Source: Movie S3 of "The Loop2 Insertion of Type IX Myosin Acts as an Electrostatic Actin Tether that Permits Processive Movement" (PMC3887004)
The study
The authors purify the single-headed motor region of C. elegans myosin IX (Myo IX head) from Sf9 insect cells, along with versions lacking either the N-terminal extension or the loop2 insertion, and use in vitro motility assays to test what these two class-specific domains do.

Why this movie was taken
It is the example for the undeleted Myo IX head in the filament gliding assay. There are no cells. Biotinated motor (200 nM) is fixed to a coverslip through biotinated BSA and streptavidin. Rabbit muscle actin filaments labelled with TRITC-phalloidin (white) are added without ATP (rigor conditions), then 2 mM ATP with methylcellulose starts the assay. The motor itself is not labelled. Single panel, microscope with a 100x TIRF objective, room temperature. The stated interval for this construct is 10 s; the printed clock runs from 0 to about 5 min. Scale bar 10 µm.

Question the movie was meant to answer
What do actin filaments do on a surface coated with Myo IX head once ATP is present, and if they change position, how and how fast?

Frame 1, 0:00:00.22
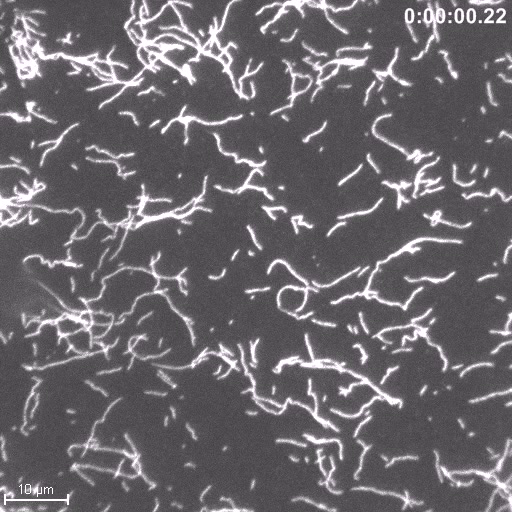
This is a reduced motility system in which myosin IX heads, anchored to glass through biotin and streptavidin, are the only motors, and actin filaments are the tracks they can push. Each head couples ATP binding, hydrolysis and product release to cycles of actin attachment and force. Because the heads cannot travel, their strokes should slide the filaments instead. Work on other class IX myosins suggests that the loop2 insertion helps a single head stay near actin even in weakly bound states, so this intact construct sets the reference for the deletions. Phalloidin stabilises the filaments, so displacement should reflect transport rather than treadmilling, and methylcellulose keeps loosely held actin near the surface.

At the start, the actin is densely captured: filaments from under a micrometre to over 10 µm lie sharply visible within the thin TIRF layer. Many hold kinks, waves and even a closed loop, which suggests pinning at several points as they landed, probably by rigor heads. The branched-looking clusters are most likely overlapping or bundled filaments, since no branching protein is present. Some fainter stretches may sit farther from the glass. One frame cannot show whether ATP has already set the heads cycling; filament displacement will be the test.

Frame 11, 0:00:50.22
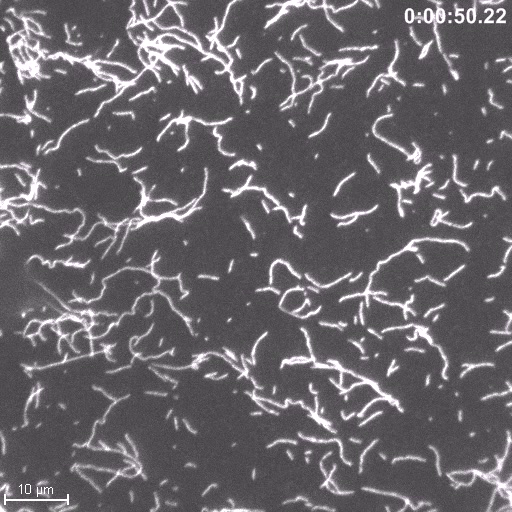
The surface-bound myosin IX heads are cycling on ATP and pushing actin. Many filaments slide lengthwise, with the rear following the path of the front. Isolated short filaments that move typically cover 1–1.7 µm in 50 s, about 27 nm/s, in small forward steps with almost no reversals. Neighbours move in opposite directions, and moving filaments show no shared heading, which rules out stage drift or flow. Each filament's direction is probably set by its polarity, since the heads are anchored without a common orientation.

Movement is uneven: nearly a third of isolated short filaments stay still, as do tangled clusters and one long hooked filament, perhaps because non-cycling or opposed heads resist. A second filament begins to slide out of the clump at the hook's far end. The closed loop deforms and opens on one side. A zigzag filament comes apart where two ends had been lying alongside each other, so overlapping filaments sliding apart explain it better than breakage; another bent filament also separates, by either route. Little actin is lost, consistent with heads, helped by methylcellulose, retaining it near the glass.

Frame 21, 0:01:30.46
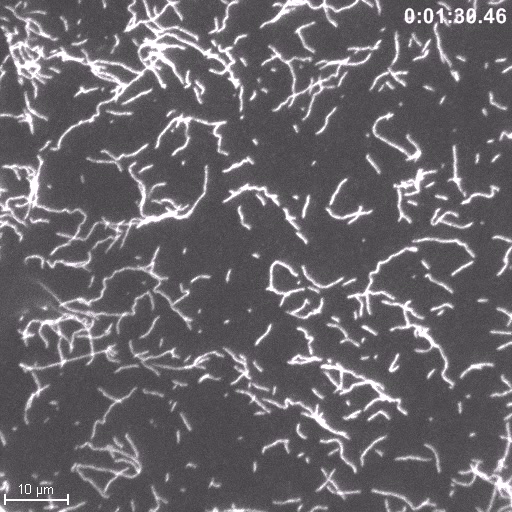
The myosin IX heads keep sliding actin at about the same pace, with no sign that cycling is slowing. Moving short filaments typically travel at about 29 nm/s, while roughly a quarter still do not move. A curved filament and the short one trailing it both advance along the same line by roughly 1.4 µm in 40 s. Movement accumulates gradually rather than in jumps, as expected if many anchored heads stroke out of phase and hold each filament between strokes.

Force also keeps remodelling the longer actin. The long arc splits near its apex late in the interval, its outer part sliding away along the existing curve; breakage or two overlapping filaments parting would both fit. The former loop now lies as separate arcs, and one straight filament develops a bent rear, probably because part of it is held while the rest is driven. Beside the hooked filament, which stays put, the second filament slides further out of the clump at its far end. Dense tangles rearrange at their edges but mostly stay put, which suggests opposed pushing or fixed attachments.

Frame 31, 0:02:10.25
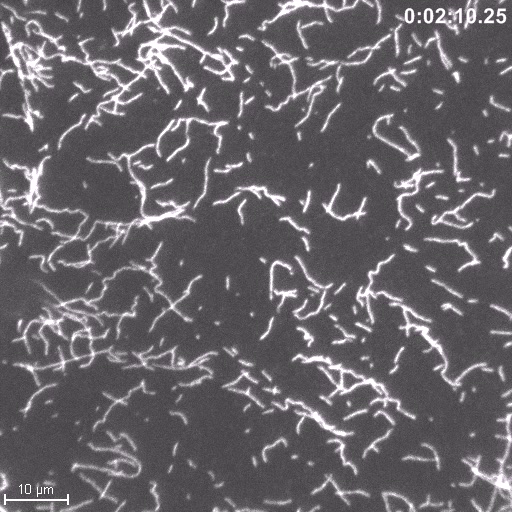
The myosin IX heads still drive actin at a steady pace more than two minutes in, typically about 30 nm/s, with no sign that they are slowing or running short of ATP. The arched filament beside the former loop slides around its own bend, its upper end retreating about 1.4 µm as its lower end gains about 1.5 µm. It therefore moves as a whole rather than shortening, at about 35 nm/s. A straight filament nearby covers a similar distance.

Opposed motion keeps pulling the longer structures apart. The long arc's outer part moves off by nearly 2 µm while its inner part slides the other way, leaving a short piece almost in place between them. That piece lies where the inner part had an unusually bright tip, so two overlapping filaments parting is at least as likely as breakage here. The central arch also separates into pieces that move apart. Elsewhere sliding filaments meet others, making new bends and junctions, which are probably contacts rather than true joins: a U-shaped structure has just been assembled from three filaments that lay apart at the start.

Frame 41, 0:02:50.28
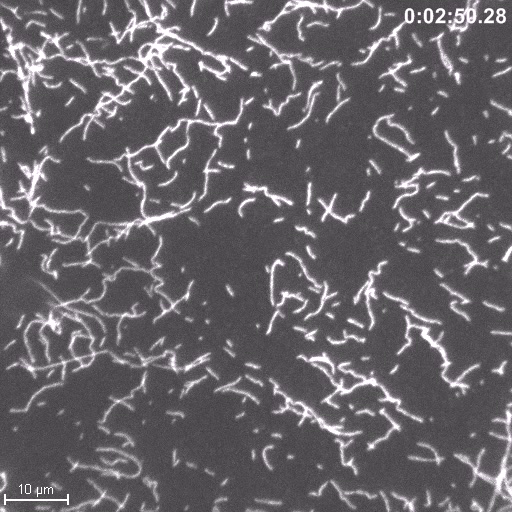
The myosin IX heads keep actin sliding at an unchanged pace. A straight filament advances about 1.4 µm in 40 s, roughly 35 nm/s and a little faster than most, until its front meets a shorter one. The arched filament again moves around its bend, one end withdrawing by about the distance the other gains. Nearly three minutes in, neither ATP supply nor head activity appears to be limiting.

Composite structures come apart along the filaments that built them. In the U-shaped structure, the left arm slides straight through the corner and forms a cross, and the right arm, which had glided across the base earlier, moves clear of it. A filament likewise pulls clear of a star-like hub, moving off lengthwise by 1.5–2 µm. Heads probably drive each member along its own polarity, sorting overlapped actin without any crosslinker.

Gliding also makes new contacts. The filament that slid out from the far end of the hooked filament now runs its front into a short piece held under the hook's other tip, so the two join into one outline, and its front begins to bend. The dense tangles still change mainly at their edges.

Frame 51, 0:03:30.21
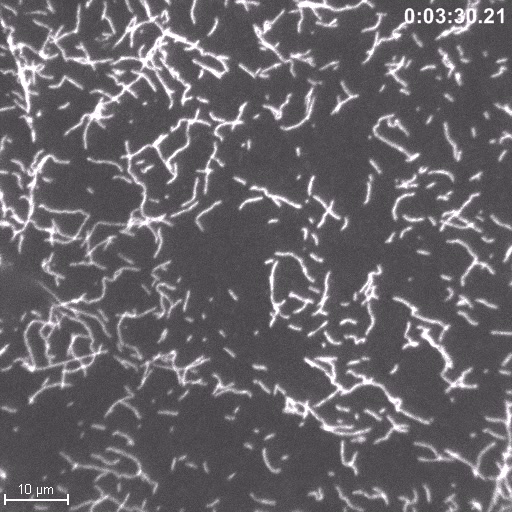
The myosin IX heads still slide actin at about 30 nm/s, and this interval shows what happens when a filament's front is stopped. Beside the stationary hooked filament, the second filament's front stays held at the short piece under the hook's tip while its rear keeps advancing, by about 1.5 µm in 40 s. The slack gathers into waves and then a small curl near the front. The heads are therefore probably pushing the rear against a held front, so compression buckles the actin.

The straight filament whose front had run into a shorter one also hooks near its middle and separates there into two pieces by 3:10. It had glided as one unit without any bright overlap, so breakage is a fair candidate, although a dimmer spot at that place could have been two ends in contact.

Free ends keep moving lengthwise. A C-shaped filament travels around its own curve, and a short piece separates from a longer filament as the two slide opposite ways, favouring parted overlap. The large arch and the bright junction below it open further, but breakage cannot be excluded there. The motors are thus both dispersing the network and, where a front is blocked, crumpling single filaments.

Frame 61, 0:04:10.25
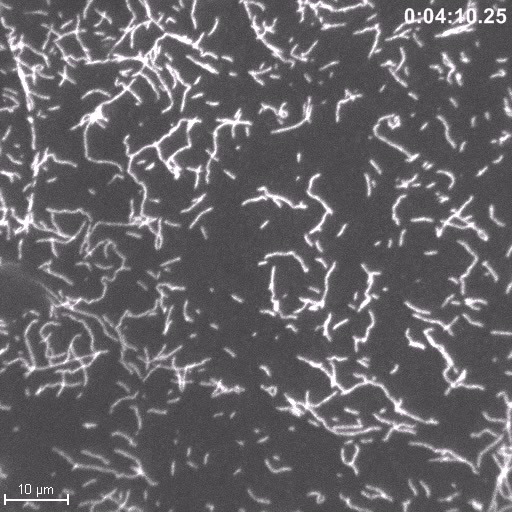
Late in the assay the myosin IX heads are still sliding actin at about 30 nm/s, and the blocked filament beside the hook is now wound into a ring. Its rear has been drawn in until the whole filament, about 5 µm long, forms a curl about 2 µm across next to the stationary hook, strengthening the case for rear pushing against a held front.

Other rings form differently. At the lower end of a long zigzag filament, a second filament lying along it slides straight past the bend and nearly closes a gap there, so that loop is made by two filaments rather than by winding. In a formerly V-shaped structure, a lengthening arm and a separate short filament are closing another outline.

Other junctions come apart or form. An angular structure, which had formed when two separate filaments met, separates again: the straight one moves about 1.6 µm along its axis in 40 s and the short one leaves on a different course. A cross becomes an S-shaped chain as its members slide apart. A filament emerging from a dense, star-like cluster meets another end to end, probably contact rather than annealing.

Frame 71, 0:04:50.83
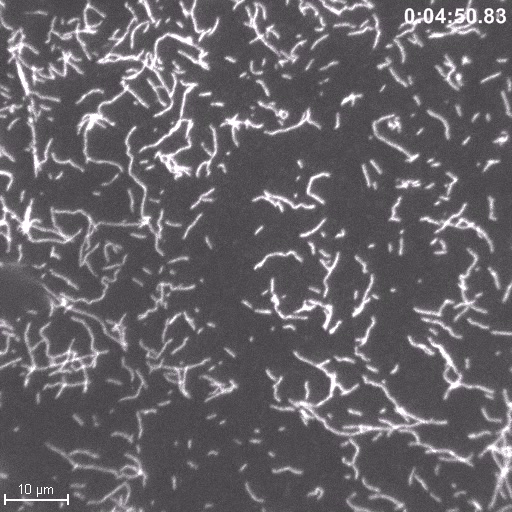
Nearly five minutes after the start, the myosin IX heads are still sliding actin, typically at about 30 nm/s with the fastest short filaments above 40 nm/s, so neither fuel nor active motors appear to have become limiting. About a fifth of isolated short filaments still do not move.

The S-shaped chain parts at its lower corner. Its upper member slides around its own bend, one end gaining roughly what the other gives up, while the lower member withdraws in the other direction. These are two of the filaments that had crossed earlier, so this is polarity-driven sorting rather than breakage. The polygonal mesh also detaches from the long wavy filament beside it and bunches at its lower edge, so the same forces both disperse and compact actin.

The outline in the formerly V-shaped structure closes and then reopens as one arm slides away, as expected of overlapping filaments rather than a wound ring. The zigzag's loop is now closed by its second filament and persists. The curl beside the hook looks tighter, and one end has begun to slide out of it, away from the hook, by about 1 µm.

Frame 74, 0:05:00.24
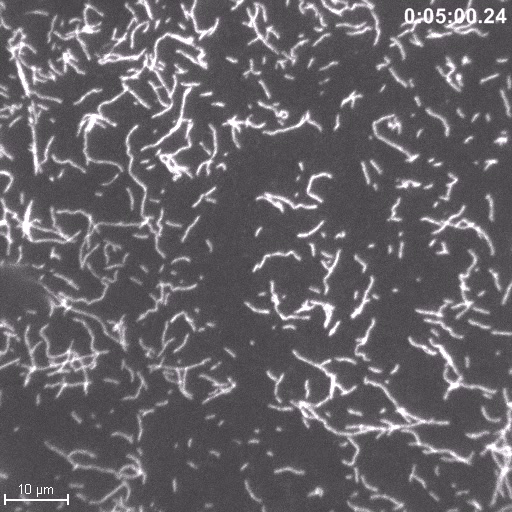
The myosin IX heads are still sliding actin in this last interval, which covers only about 9 s. Isolated short filaments that move typically advance about 0.3 µm along their axes, or roughly 30 nm/s. One step that short is a rough measure, but it agrees with the longer intervals. The C-shaped filament again travels around its own curve, its upper end advancing about as far as its lower end withdraws, so it is carried as a whole rather than shortened.

Contacts still change: two short filaments close the gap between them and now meet end to end, while a wavy filament below the large network shows a new gap at its lower bend, from either breakage or parted overlap. The zigzag's loop and the curl beside the hooked filament persist, the curl with one free end protruding.

Over five minutes, anchored heads have therefore driven slow, sustained gliding. Because many heads probably share each filament, this does not show whether one head is processive, and the roles of loop2 and the N-terminal extension need the deletion constructs.

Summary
Myosin IX heads fixed to glass couple ATP turnover to strokes on actin. Because the heads cannot travel, they push the filaments instead. At 0:00 actin lies densely captured, with kinks, clusters and a closed loop, probably pinned by rigor heads. By 0:50 many filaments slide lengthwise, neighbours often in opposite directions, probably set by filament polarity. Isolated short filaments that move typically do so at about 30 nm/s, and the pace holds to 5:00, so neither ATP nor active heads visibly run short.

The same forces remodel composite structures. The loop opens by 0:50 and lies as separate arcs by 1:30. The long arc parts late in that interval. Three separate filaments glide together into a U by 2:10, and by 2:50 they slide through each other into a cross. From 2:40 a filament whose front is stopped beside a stationary hooked filament is driven on from behind, buckles, and is wound into a curl by 4:10. Dense tangles mostly hold position but loosen or bunch at their edges, probably under opposed pushing or persistent attachments.

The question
With ATP present, most filaments glide lengthwise along their own paths over Myo IX heads, with no common direction. Moving short filaments have a median near 30 nm/s, mostly between 20 and 40 nm/s, with no slowing over five minutes; about a quarter of short filaments stay still. Opposed neighbours and the lack of a common heading exclude drift or flow. At 2:10 and 5:00, curved filaments gain at one end what they lose at the other, which shows transport rather than shortening.

The movie answers clearly that filaments move, how, and roughly how fast, although long and tangled filaments were not measured. It shows no ATP-free control, so ATP dependence rests on the assay design. It cannot show whether a single head is processive. The companion movies, measured the same way, suggest faster gliding without the N-terminal extension (about 70 nm/s) and slower gliding without loop2 (about 20 nm/s), but each is one field.

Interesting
1. Some filaments hardly move for five minutes while neighbours glide, including a short one beside the hooked filament. Non-cycling heads or balanced opposing heads could hold them. I am confident of the immobility, not the cause. Blocking inactive heads with unlabelled actin, which raises the motile fraction in muscle myosin assays [PMC6494787], or varying motor density would test this.

2. One filament glides out from the hooked filament's far end, jams at a short piece under its other tip and curls up, with its rear still advancing. Heads pushing the rear toward a held front fit this well. I am fairly sure, because it glided freely before it was blocked. Polarity-marked, sparse actin would confirm it, and curl size could help estimate force.

3. Separate pieces increase by about half while total actin length hardly changes. This could reflect polarity sorting or severing. Sorting is well supported where a U, a cross and an S-shaped chain can be traced to separate filaments. Severing is uncertain: muscle myosin breaks gliding actin, probably by buckling it against resisting heads [PMC4995457], and a filament that hooked and split at 3:10 after its front was blocked is the best candidate here. Two-colour actin would separate the two. Weakly bound heads may help retain short pieces, but actin also stays near the glass on the motor lacking loop2, so loop2 is not obviously needed for that.

